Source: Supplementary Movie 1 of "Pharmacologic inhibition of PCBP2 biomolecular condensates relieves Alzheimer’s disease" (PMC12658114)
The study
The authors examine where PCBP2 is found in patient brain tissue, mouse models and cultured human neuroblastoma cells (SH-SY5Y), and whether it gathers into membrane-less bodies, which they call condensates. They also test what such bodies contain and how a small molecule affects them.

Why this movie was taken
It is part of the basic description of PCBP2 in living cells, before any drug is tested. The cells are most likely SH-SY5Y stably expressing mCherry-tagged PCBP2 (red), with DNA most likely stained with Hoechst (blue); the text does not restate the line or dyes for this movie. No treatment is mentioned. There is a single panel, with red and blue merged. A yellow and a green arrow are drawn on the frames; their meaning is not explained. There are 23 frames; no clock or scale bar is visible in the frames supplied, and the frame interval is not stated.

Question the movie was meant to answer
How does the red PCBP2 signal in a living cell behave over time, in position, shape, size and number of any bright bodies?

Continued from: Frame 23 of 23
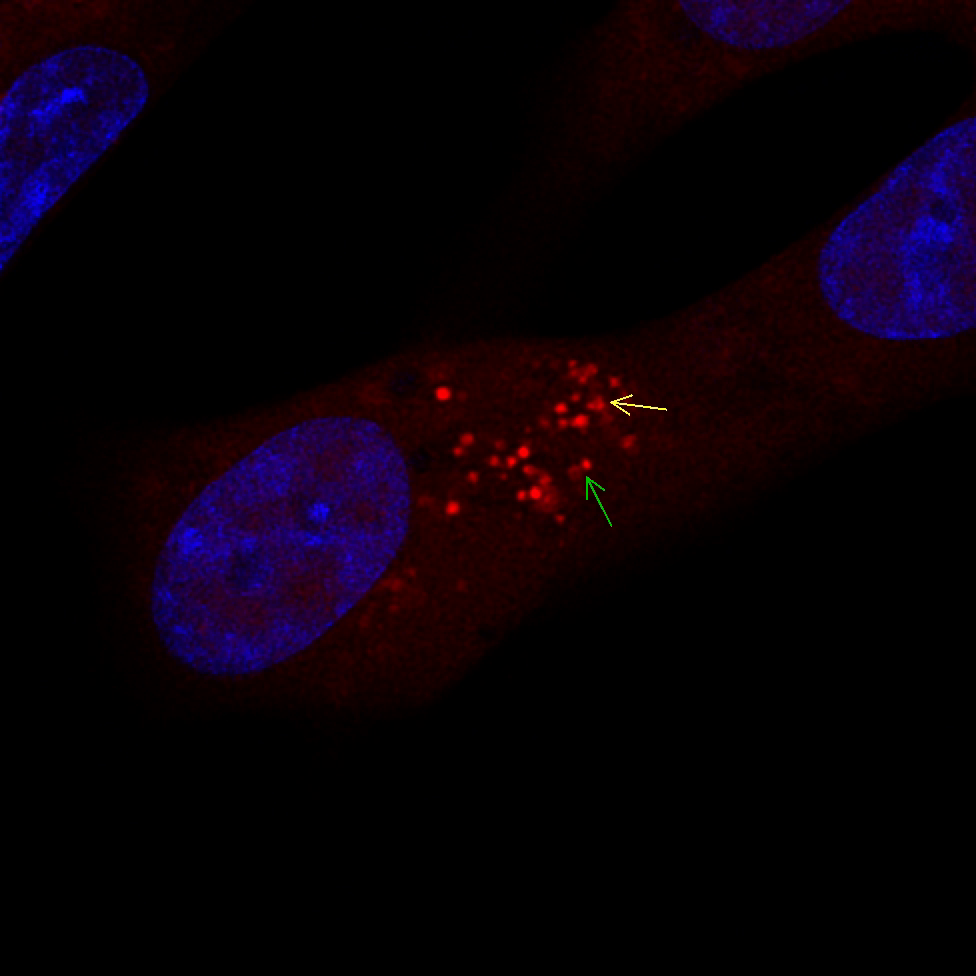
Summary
PCBP2 exists in two pools in this probably untreated neuroblastoma cell: dim protein spread through cytoplasm and nucleus at similar strength, sparing nucleolus-like patches, and about thirty bright bodies, all cytoplasmic and clustered on the extension-facing side of the nucleus. Multivalent protein–RNA contacts could build such bodies, but this movie does not test their composition.

The bodies are present from frame 1, and the cluster persists to frame 23. Diffuse signal falls by about 16%, and by about 13% in a neighbour, so bleaching probably explains it. Most bodies jostle among the same neighbours, as expected in crowded or cytoskeleton-bounded cytoplasm. They often touch and part. A tight central pair comes apart in frames 5–7, with one lobe dividing into a spot that stays and a piece that slides to the top of the cluster. There it joins another body, looks compact in frame 11 and separates by frame 14. A smooth oval at the yellow arrow lasts two frames (16–17). At the green arrow, an arriving body makes contact in frame 18, forms a single rounder spot in frame 20, and a separate body lies beyond by frame 21. A body beside the nucleus brightens and moves late (frames 21–23), probably entering focus.

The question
The movie answers this partly. It clearly shows that the PCBP2 bodies are cytoplasmic, persistent, mostly round and mobile, typically shifting about a fifth of a diameter per frame, with steps of one to two diameters for a few. Shapes change mainly when neighbours touch or overlap. Fusion-like events do occur: touching bodies become one compact spot at the yellow arrow (frame 6, then 16–17), in the central cluster (frame 11) and at the green arrow (frame 20). None is seen to round up and stay merged; each opens again within a few frames, so overlap in depth, brief adhesion, or fusion followed by splitting remain possible. Number and brightness vary locally, but a single optical plane cannot separate assembly or dissolution from movement in depth. With no stated frame interval or scale, speed and size stay unknown. The movie does not establish liquidity or rule out lysosomes. In the study's companion movie with 1,6-hexanediol, bright bodies become scarcer, as weakly held condensates would, but that cell also shrinks and no untreated cell is shown beside it.

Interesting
One body appears to travel from the central column past the green-arrow pair into the extension, covering about six to seven of its diameters (frames 17–22). Its signal is nearly the same before and after the encounter, which argues against lasting exchange of material with the pair. This could be microtubule transport, perhaps by riding on an organelle, as RNA granules do on lysosomes in other cells (PMC6890474). The body beside the nucleus also starts a run in a similar direction in frame 21. Confidence is moderate, because the traveller's identity is uncertain as it passes the pair. Faster volumetric imaging with labelled microtubules and lysosomes, with and without nocodazole, would test this.

The bodies gather on one side of the nucleus throughout, although diffuse PCBP2 surrounds and fills it. They may be held near the centrosome, Golgi or lysosomes. The asymmetry is clear in this plane, but its cause is a guess. Centrosome and organelle markers in many cells, imaged in depth, would test it.

A hazy PCBP2 patch stays beside the largest central body from frame 1 to frame 23 while its neighbours rearrange. It could be a looser PCBP2-rich assembly that anchors small bodies, or simply a body out of focus. I am confident it persists, but not what it is. Z-stacks would separate these, and photobleaching recovery would compare its exchange with that of compact bodies.

